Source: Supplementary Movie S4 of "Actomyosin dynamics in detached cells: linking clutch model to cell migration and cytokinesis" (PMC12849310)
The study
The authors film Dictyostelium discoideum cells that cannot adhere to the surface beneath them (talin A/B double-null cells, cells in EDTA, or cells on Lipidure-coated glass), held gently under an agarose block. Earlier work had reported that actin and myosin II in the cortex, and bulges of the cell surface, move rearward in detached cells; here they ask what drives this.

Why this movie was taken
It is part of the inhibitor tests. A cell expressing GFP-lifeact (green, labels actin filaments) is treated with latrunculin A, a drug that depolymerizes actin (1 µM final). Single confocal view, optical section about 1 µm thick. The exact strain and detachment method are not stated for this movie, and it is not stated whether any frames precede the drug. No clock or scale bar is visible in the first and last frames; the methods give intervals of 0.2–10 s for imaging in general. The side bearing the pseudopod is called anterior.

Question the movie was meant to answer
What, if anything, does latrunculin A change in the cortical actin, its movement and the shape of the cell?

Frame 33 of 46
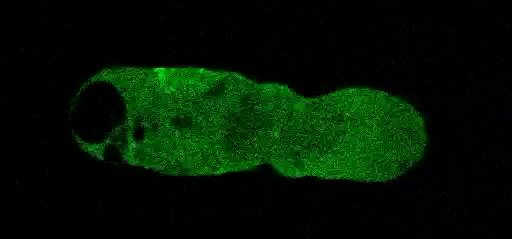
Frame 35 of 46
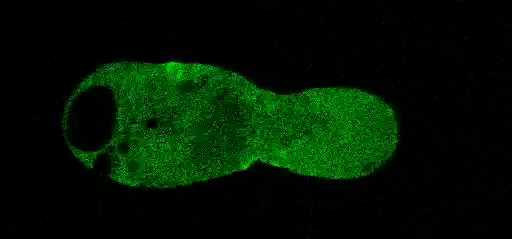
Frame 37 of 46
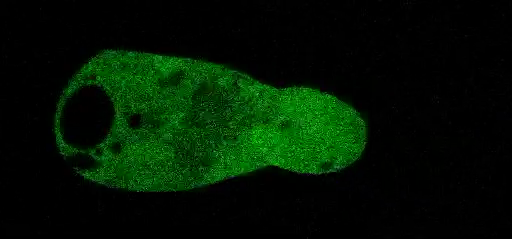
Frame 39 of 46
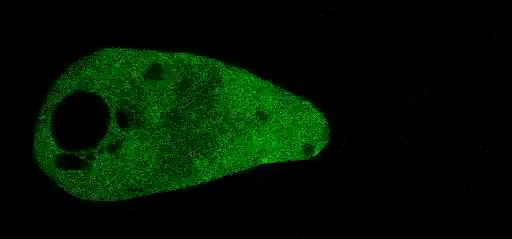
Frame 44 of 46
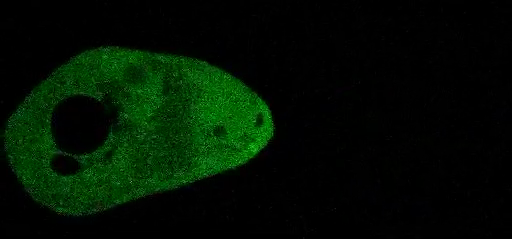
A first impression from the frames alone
The non-adherent cell shifts its mass rearward more after cortical transport fails than during it. Through about frame 31 bulges travel rearward continually, yet the cell body stays in place and only lengthens slightly. After transport lapses, the tip retreats a long way, the rear margin advances to the image edge, and the centre of the outline moves rearward by roughly a third of the cell length (estimated by eye). The large vacuole stays nearly fixed in the image from about frame 37, which argues against simple stage drift. The notes describe rounding and cytoplasmic flow. However, at low Reynolds number, where a cell's inertia is negligible, net displacement of the whole cell also depends on how drag or friction is shared between its ends. The former front may slip freely while the broad rear, pressed between agarose and glass, or the vacuole region acts as a weak anchor. Drift of the agarose or polarity reversal is also possible.

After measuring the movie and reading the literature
Actin-drugged amoeba slumps backward by a third length
In the one drug-treated cell filmed, as actin transport fails the unattached amoeba not only pulls in its front but pours its contents toward its tail, so that the middle of its outline moves back about 10 micrometres in 77 seconds; what fixes the direction is untested.

Limits first: this is one cell, in one optical plane, without beads, vehicle control or z-stack. No other latrunculin movie exists, so repetition and cause cannot be tested here.

A detached Dictyostelium cell can send waves of cortex rearward for minutes while staying put. The claim is that this cell moves more when that machinery fails, and the pixels bear it out. During frames 1-31 the outline's centre wanders and ends about 1.2 µm forward. During frames 31-46 it moves back 10.2 µm, a third of the cell's length, in about 77 s (scale and clock from Fig 2F). Thresholds and the intensity centroid agree. The tip withdraws 188 px and the rear, after first pulling in 15 px, advances to the image edge. With the rear held still, shortening would give only about 84 of the 136 px. Neither of two untreated cells moves more than about 2.5% of its length, although one was filmed for only 27 s.

Simple drift does not explain it. A notch in the lower edge stays within 259-272 px in frames 34-38 while the centroid moves 51 px and about half the area in front of it drains past. From frame 37 the vacuole stays within about 9 px and the upper flank's crest within 8 px, while the rear edge passes far beyond the vacuole. Section area is conserved within about 3%. A small bulk slide in frames 32-34, and a shift of the agarose, remain possible.

The first reader's timing needs correcting. The shift begins as transport fails: the rear neck doubles in width in frames 31-33 just as the tip starts back, and the notch stops receding from the tip at the same moment, although it is carried rearward until frame 34.

The best reading, partly inferred, is that the front loses its support and the rear its constriction, so residual tension drives contents rearward until the shape is blunt. The nearly still parts are the flanks and vacuole, not the rear edge, so a rear anchor as first proposed is not supported; greater friction at the flanks is possible but unmeasured. No actin cap marks the advancing rear, which weighs only weakly against polarity reversal, because untreated fronts also lack the label.

The paper reports halted waves and rounding by anterior retraction, and Fig 2F shows the rear reaching the panel border. Figs 1, 3, 4 and 5 contain no latrunculin cell. Rounding in latrunculin is known. What remains new is a measured backward step in one cell, a modest addition.

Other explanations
1) Stage or field drift as main cause, 0.05. Against: vacuole, flank crest and notch nearly fixed while tip and centroid move. No background debris exists to exclude it, and a small bulk slide in fr 32-34 remains possible. 
2) Agarose shift or liquid flow on drug addition squeezing the cell, 0.2. Fits the direction; not excluded, no vehicle control. Against: Fig 2F labels +LatA beside the 0 s panel and the motion begins abruptly about 155 s later with neck opening. 
3) Only the section changes while the 3D centroid stays, 0.1. Against: conserved area and agreeing intensity centroid. For: no z-stack. 
4) Active polarity reversal, 0.05. The rear rim while advancing (fr 39-42) has rim/interior ratio 0.40 against 0.38-0.43 on the flanks, so no lifeact cap, and motion slows. Weakness: at fr 35-37 the rear ratio is 0.65-0.77, most likely because the dark vacuole lies under it; untreated fronts also lack lifeact signal (paper), so absence of a cap is weak evidence; no positive control. 
5) Plain rounding with a pinned rear: arithmetic gives about 60% of the shift, not the rear advance.

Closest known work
Nearest: PMC12849310 (source, opened): same cell, halted waves and rounding by anterior retraction; what is left as new is the measured backward shift, the rear advance and the coincidence with neck opening. 
PMC3199247 (opened, passages): Dictyostelium in latrunculin A round up and become immobile; direction of shift not measured. 
PMC4328143 (opened, passages): confined stable-bleb zebrafish cells with retrograde flow lose polarity in latrunculin A; friction estimated; no backward displacement in the passages read. 
PMC12148041 (opened, passages): Drosophila fat body cells swim by rearward actomyosin waves and shape change; no such drug step in the passages read. 
PMC12019219 (not opened, abstract opening only): friction differences guide confined non-adherent cells.

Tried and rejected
First mask dropped the dim rear bulb in some of frames 18-28; replaced. Frame-to-frame patch matching was erratic (+10 to -22 px) and not used for speeds. Back-tracked vacuole template reads 94-101 px in fr 33-35 where direct segmentation failed; not used. Background debris search found none usable. First control segmentation failed in part; redone for S1-S3, with S3's rear still mis-tracked in frames 2-6. Rim test for a rear actin cap has no positive control and is confounded by the vacuole before fr 39. A claim that the vacuole stays within 8 px was wrong: about 9 px from fr 37, 11 from fr 36. The frictional rear anchor is downgraded because the rear edge moves. Literature searches for a backward step found none, within openly licensed titles and abstracts only.

